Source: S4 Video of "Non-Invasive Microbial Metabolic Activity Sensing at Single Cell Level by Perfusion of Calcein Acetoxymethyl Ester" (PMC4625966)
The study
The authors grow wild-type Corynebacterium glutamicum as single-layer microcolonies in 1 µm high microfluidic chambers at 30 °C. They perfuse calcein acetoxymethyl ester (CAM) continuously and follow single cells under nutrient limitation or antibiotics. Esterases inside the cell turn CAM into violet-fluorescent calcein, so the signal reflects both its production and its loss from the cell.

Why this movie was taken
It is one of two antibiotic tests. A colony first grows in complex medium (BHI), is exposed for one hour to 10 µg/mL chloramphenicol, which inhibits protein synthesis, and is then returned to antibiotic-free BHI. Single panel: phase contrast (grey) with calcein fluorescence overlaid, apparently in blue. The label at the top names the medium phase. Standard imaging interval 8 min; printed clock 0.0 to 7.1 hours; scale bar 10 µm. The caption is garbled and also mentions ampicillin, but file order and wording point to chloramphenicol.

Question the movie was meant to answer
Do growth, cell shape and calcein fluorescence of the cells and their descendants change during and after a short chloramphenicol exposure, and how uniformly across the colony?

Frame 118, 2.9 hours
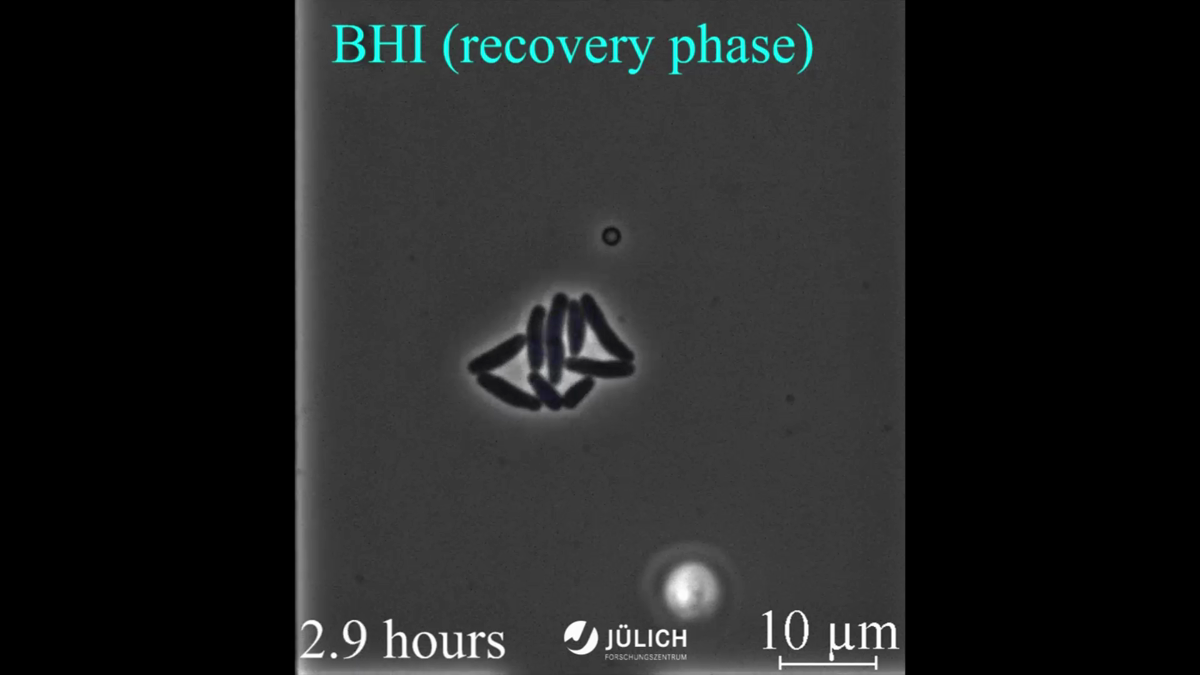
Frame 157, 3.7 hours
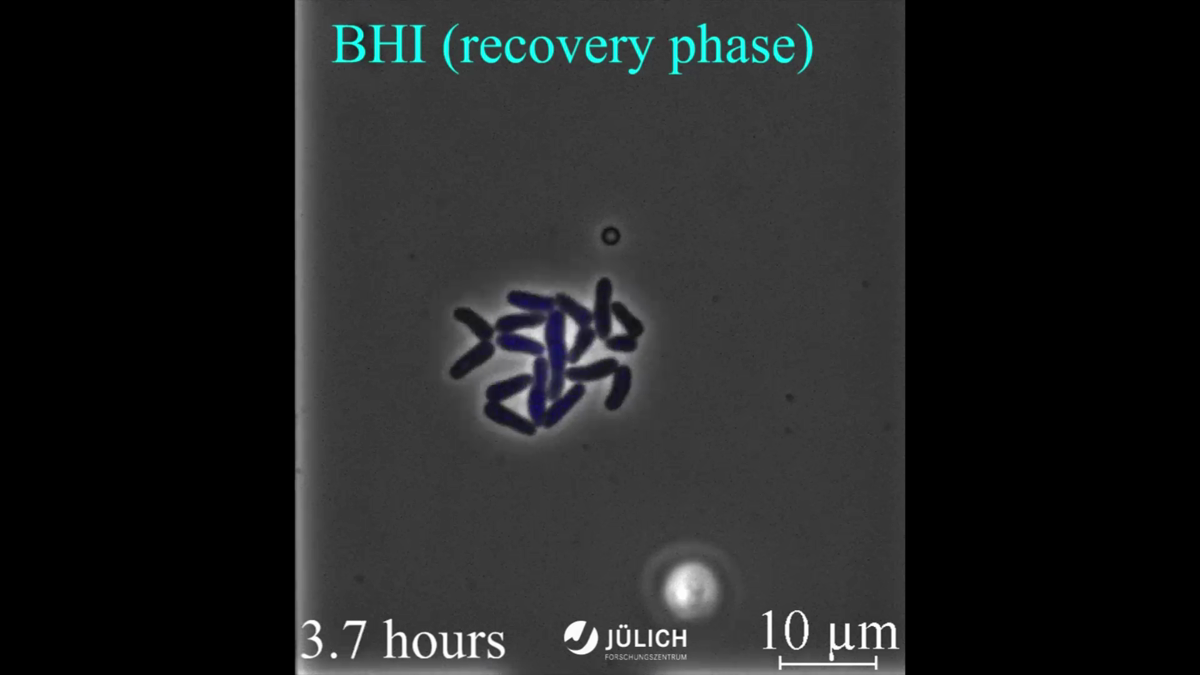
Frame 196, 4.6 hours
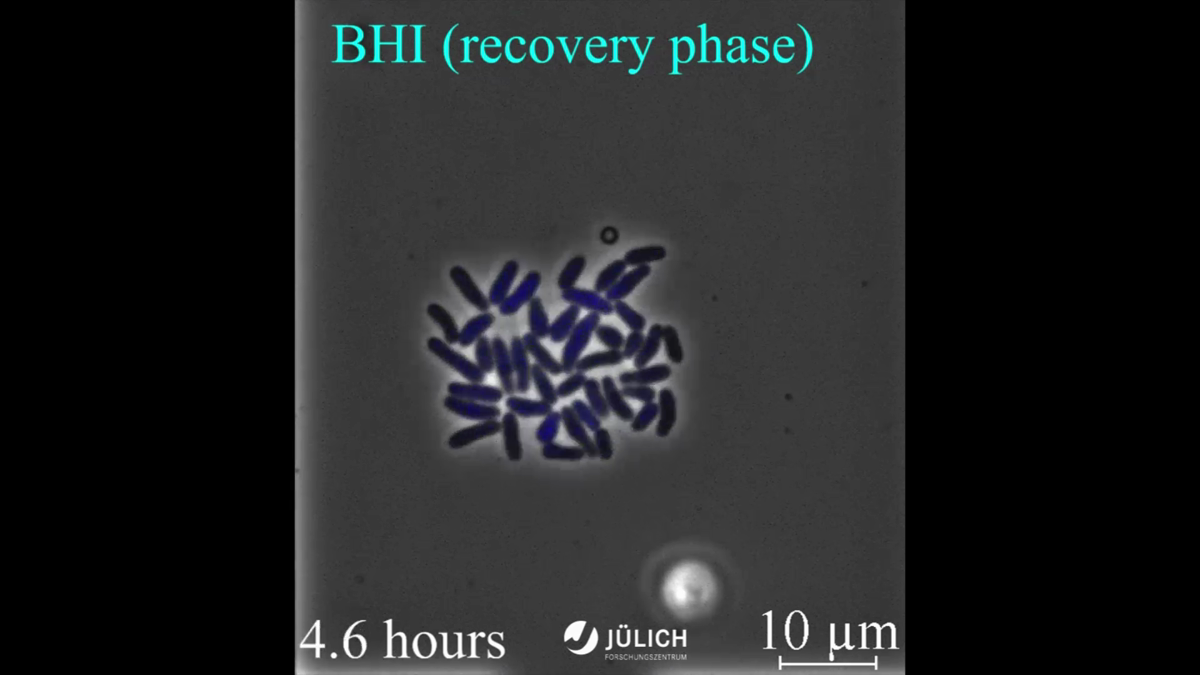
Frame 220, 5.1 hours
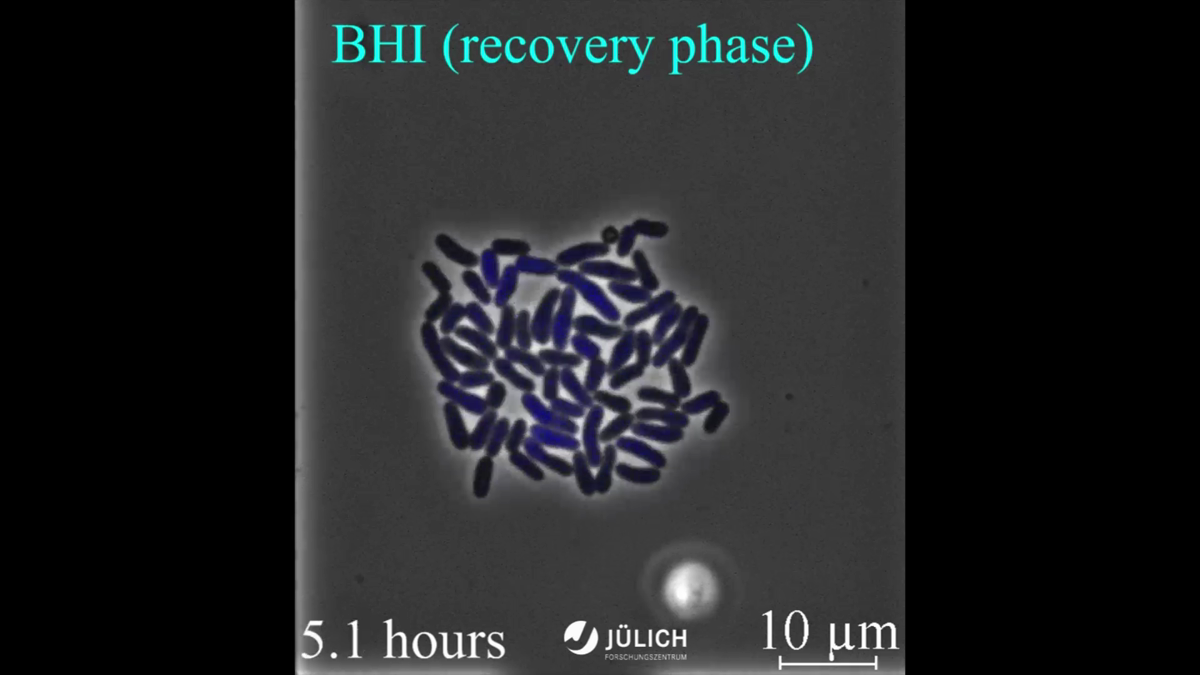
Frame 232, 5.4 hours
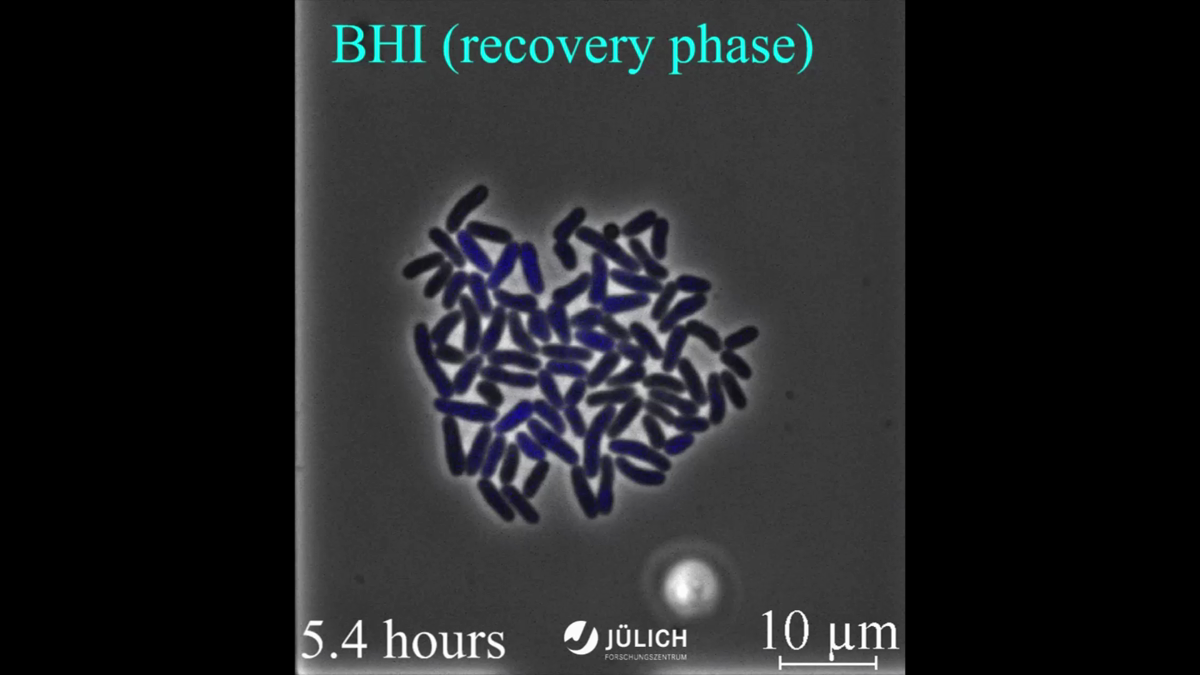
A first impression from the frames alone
Sister compartments differ in calcein before they snap apart. Several straight or end-to-end rods show a step in calcein at mid-length before visible separation. The upper inner cell then gives a dim and a brighter daughter, and the left marginal pair keeps about a threefold difference before and after its snap. A small dye should equilibrate through open cytoplasm in under a second (established physics), so a closed septum is inferred. The two compartments share medium and recent history, so the asymmetry points to unequal export, permeability or esterase. Old-pole versus new-pole inheritance of transporters or envelope is one possible cause. The calcein step could serve as a label-free readout of cytokinetic closure, giving the closure-to-snap delay.

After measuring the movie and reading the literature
Few rods show two calcein levels before snapping
In three rods checked through the snap, one of them in an untreated colony, the two halves of a still-straight cell already differed about two- to threefold in calcein, as expected if the dividing wall closes first, but most divisions show nothing above video noise and the wall itself was not tested.

The decisive tests are missing: no membrane stain, no bleaching of one half, no neutral cytosolic protein. The population stand-in came out against the claim: half-to-half ratios persist through the snap, but short cells that do not divide keep theirs equally well.

What remains is three rods. Corynebacterium glutamicum builds a cross-wall and then snaps, so a sealed, still straight rod is expected. The lower daughter of a left-margin cell is, at frame 267, one straight rod without a phase gap, one half three times as bright as the other (25 vs 77 units) with a sharp change near mid-length. At 273 it has bent there and the halves read 28 and 76. Fainter unevenness on the same side at 255 and 261 puts the step at least one, perhaps two or three, 8 min intervals before the snap. A second rod (237 to 243) and one in untreated BHI (39 vs 19, then 33 vs 16) behave alike, so the antibiotic is not required. A closed septum is inferred; why the halves differ is untested.

The rest of the observation does not hold. At 2.7-3.0 h the signal is 3-7 units in compression blocks. The 'left marginal pair' at 5.8-6.1 h was already two cells from 243, and their mother was even at 237: that difference arose at or after separation. The first reader merged two successive divisions.

As a general property it is weak. Contrasts above twofold occur in 3 of 61 long rods against 6 of 608 short ones here (p=0.04), 1 of 89 against 3 of 412 in S1 BHI, and none in S1 CGXII, 0 of 150. A fixed mid-cell window shows no trend with length. None of 57 matched divisions exceeded twofold before the snap and 8 did after; of those 8, five leaned the same way before, one was even and two leaned the other way. Strong contrasts tend to point to the colony centre (72%), suggesting glow from neighbours, and the best rod does so too.

The source paper plots whole-cell means; Fig 10, the figure of this experiment, and Fig 3 show no within-cell step, nor do the passages read. The nearest paper opened reports fast snapping following septation in this species; a study of septal assembly before snapping could not be opened. Only the calcein readout is left as new, in three cells. Raw fluorescence with a membrane stain would settle it.

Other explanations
(a) Compression blocks and colour subsampling: explain the 2.7-3.0 h steps (about 85%); an edge rod at 207 is partly one flat rectangle. Unlikely (<10%) for the 267 rod, whose profile is stable across re-encodings.
(b) Glow from neighbours or colony centre: 72% of 74 strong contrasts in radially oriented cells are brighter inward, against 54% of 556; probably makes most mild gradients (60%). The 267 rod's bright half also faces inward, which fits this rival, but its 3x sharp step is among the brightest objects and survives the bend. Against: measured local glow did not remove the pre/post correlation.
(c) Parted cells lying in line: true for the pair at 249-261; no phase gap in the 267 rod.
(d) Uneven focus, thickness or nucleoid exclusion: no matching phase change at 267, but not excluded without a second dye (about 10%).
(e) Difference arises only after separation: fits 237 to 243 at the margin, and 8 divisions >2x after against 0 before; probably the common case at 8 min sampling (about 60%).

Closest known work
Nearest opened: PMC4999543 (Zhou 2016, passages): C. glutamicum snaps in about 10 ms following septation. Same: septum before snap, same species. Different: no calcein, no sister levels. What is left as new: only that perfused calcein shows the two compartments at different levels in a few unmodified straight rods.
PMC6693342 (Zhou 2019, septal envelope assembly prior to V snapping in C. glutamicum): not in the open collection, known only by title; it may already date closure.
PMC9897464 (opened, passages): RipA-system mutants delay V-snapping; no calcein in the passages. PMC3989709 (opened, passages): review listing cell separation as its own step. PMC9678360 (abstract seen, full text searched for calcein, no match): sister asymmetry in mycobacteria. PMC6978421 (searched, no match). Eight searches found no paper using a calcein step before snapping; the collection is partial.

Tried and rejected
Against the reading: (1) pre-snap half ratio vs daughter ratio correlates (rho 0.44, n=57 main; 0.31, n=33 S1 BHI, p=0.08; 0.63, n=83 S1 CGXII), but short or non-dividing cells persist as well (rho 0.53-0.71 main below 50 px, 0.50-0.53 BHI below 44 px, 0.29-0.56 CGXII below 42 px), so it is not evidence of closure. (2) Fixed-window mid-cell contrast has no length trend and does not beat off-centre windows. (3) S1 CGXII has no long-rod excess; S1 BHI has none at 2x. (4) 2 of 8 strongly unequal main divisions reversed side across the snap; mis-segmentation not excluded. (5) Ratios one time point earlier also correlate with the daughters (rho 0.55, 0.47, 0.36), which closure or a standing gradient could give. (6) The third main rod >2x in the length test (261 at (650,186)) is faint after its snap and was not kept. A further S1 BHI rod (171) was not followed after the snap. Old-pole rule: one lineage only. Delay distribution: not measurable at 8 min.

